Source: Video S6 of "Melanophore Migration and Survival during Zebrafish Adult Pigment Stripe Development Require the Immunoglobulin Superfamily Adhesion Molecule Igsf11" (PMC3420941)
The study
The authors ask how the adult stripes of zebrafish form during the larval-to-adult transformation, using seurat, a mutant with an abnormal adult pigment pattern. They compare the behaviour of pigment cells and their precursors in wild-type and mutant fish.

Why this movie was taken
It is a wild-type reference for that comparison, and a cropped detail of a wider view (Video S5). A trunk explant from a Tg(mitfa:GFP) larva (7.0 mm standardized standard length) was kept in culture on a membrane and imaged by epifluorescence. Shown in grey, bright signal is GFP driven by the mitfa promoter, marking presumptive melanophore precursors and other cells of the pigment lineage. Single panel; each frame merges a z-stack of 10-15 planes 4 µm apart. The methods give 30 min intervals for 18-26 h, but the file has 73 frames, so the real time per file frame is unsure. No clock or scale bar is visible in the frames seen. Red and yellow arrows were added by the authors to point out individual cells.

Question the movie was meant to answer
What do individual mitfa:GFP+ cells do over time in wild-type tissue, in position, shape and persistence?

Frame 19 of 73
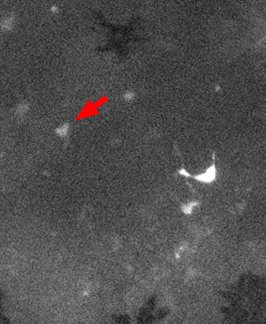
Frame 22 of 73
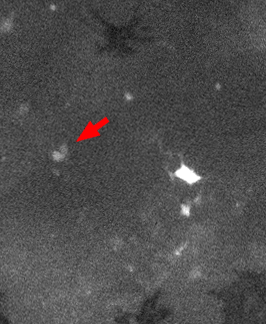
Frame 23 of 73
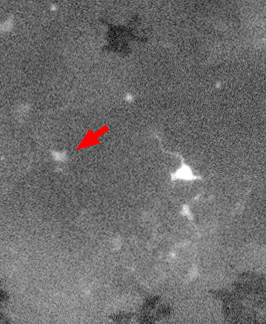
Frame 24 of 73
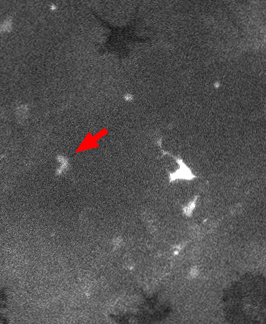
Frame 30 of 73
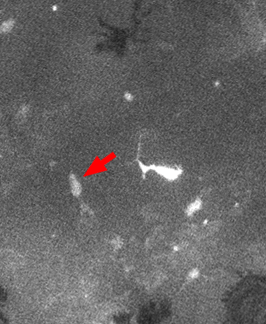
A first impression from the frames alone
A barely visible cell at the stripe edge becomes one of the brightest GFP+ cells. Frames: this cell is a faint, diffuse patch around 19-29, distinct by 33-35, elongated and bright at 40-44, and near saturation from about 46 to the end. The static specks in the upper tissue gain no comparable brightness, and the isolated one later fades, so global exposure does not explain it. The earlier notes covered its crawl but not its brightening. Inference: mitfa promoter activity may rise as a precursor commits next to existing melanophores, so recruitment could happen by switching on in place as well as by migration. Alternatives are the cell rising from a deeper layer into the imaged planes, or compaction concentrating the same GFP.

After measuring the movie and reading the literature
A faint pigment precursor brightens beside the stripe
In cultured zebrafish skin, one faint GFP-labelled cell next to the dark stripe cells becomes about eight times brighter over roughly a day and a half, but a few cells away from the stripe and in a mutant brighten too, so it is most likely an ordinary precursor arriving or maturing; the cause was not tested.

The test that would settle the cause, GFP summed through unmerged z-planes or against a constitutive label, cannot be run on this file. What follows is a confirmed brightening with an untested cause, in one cell of one explant.

The cell beside the melanophore row is a faint patch at frames 13-23, distinct by 31, elongated at 42-45 and a saturated teardrop from about 50. Summed GFP rises from 3,861 to 28,827 units, 7.5-fold, with or without gain correction, and this is a lower bound because the core clips. Signal outside the clipped core rises too. A neighbouring spot at the same stripe edge stays flat until the red-arrow cell passes, and 3 of 3 specks fade. The same cell rises six-fold in the overview, S5.

Compaction alone and whole-field focus do not explain this, although melanophore edges do sharpen over the movie. Movement of this one cell towards the surface remains a serious rival. Budi and colleagues filmed mitfa:GFP+ cells emerging near the horizontal myoseptum in this line, and the present paper's S8 caption mentions gradual changes from focal-plane migration. Against depth alone, the signal does not steadily concentrate (a weak test, given clipping) and rises about 1.4-fold after processes are sharp. I infer arrival plus some real GFP accumulation, about 55%.

The proposed meaning, commitment beside existing melanophores, is not supported. In S5, 3 other cells brighten far above the stripe; in the seurat mutant, S7, a fixed cell and two late-appearing cells do. In S8, a detail of S7, 2 of the measured blobs rise three-fold or more; most fall. One visible riser there goes from blurred to sharp and then looks broken up near the authors' yellow arrow, so brightening need not mean maturation. The target makes no visible melanin by frame 73, and mitfa is also active in progenitors and xanthophores.

The paper does not report brightening, but Figure 8A shows it unmarked: the cell is inconspicuous at 10:30 and bright at 22:00. Matching those panels gives about 30 minutes per frame, so about 36 h in all and doubling in about 10 h.

Conclusion: a sound measurement of what is probably an ordinary event. Beyond Budi 2011, it adds only one cell's intensity time course.

S8 count: 13 blobs were planned for reporting, but the script printed 11 before an error; of those 11, 2 rose at least three-fold, 1 was near flat and 8 fell to half or less. Where this report says "of 13", read "of 11".

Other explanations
1) Rise from a deeper layer, or less scatter above, alone: about 40%. For: diffuse start; S8 caption mentions gradual changes from live cells migrating to different focal planes; Budi 2011 filmed emergence near the horizontal myoseptum. Against: continued rise once sharp, no steady concentration of signal. 2) Whole-field focus or settling: under 5%. Melanophore edge sharpness in S5 rises 0.9 to 1.3-1.4 (two) and 0.8 to 1.1 (one), but specks fall and the neighbouring spot is flat. 3) Display gain: rejected (raw and corrected agree). 4) Compaction alone: rejected (integrated flux and half-maximum area rise; late area is inflated by clipping). 5) Uptake of debris from the yellow-arrow cell: under 3%. Brightening begins before fragmentation (frame 35) and shows no lasting step when debris vanishes (17,293, 18,110, 16,616 at 46-48). Untested with a macrophage label.

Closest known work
Nearest: PMC3098192 (Budi 2011; opened), same line and assay. About half of hypodermal mitfa:GFP+ cells arrive during imaging, some near the horizontal myoseptum; extra-hypodermal mitfa transcript is lower than hypodermal; GFP+ cells acquire melanin; late metamorphic melanophores develop at stripe sites. Left as new: only a single-cell intensity time course, which I did not find in the passages read (its videos were not seen). PMC6588384 (opened): mitfa is early in pseudotime, falls marginally with melanophore differentiation, and is expressed in xanthophores; weakens brightness as a sign of commitment. PMC4764569 (opened): unpigmented xanthoblasts in stripe regions, an alternative identity. PMC10139689 (opened): mitfa+ progenitors among adult stripe melanocytes differentiate directly in regeneration; measured intensity is aox5. PMC5360516 (not opened; abstract): Wnt and Mitfa positive feedback in differentiating melanocytes.

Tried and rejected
Automated ranking of tracks of 25+ frames: S5 20 of 181 and S7 18 of 231 at 3x or more, with 32 and 27 at a third or less. Strips showed some hits are neighbours entering the aperture or melanophore background, so these are not frequencies. Speck positions were wrong in a check, redone in 15. The neighbouring spot was misplaced in a check (177,263), giving a false fall from frame 25; redone near 175-184,250 in a check. Red-arrow cell rises 14,100 to 24,100 while moving to a different background, so only suggestive. Backward tracks in S5, S7 and S8 sometimes jump to neighbours (several S8 blobs share one start point), so ratios there are rough. The S8 script stopped on a format error after 11 of 14 printed rows.

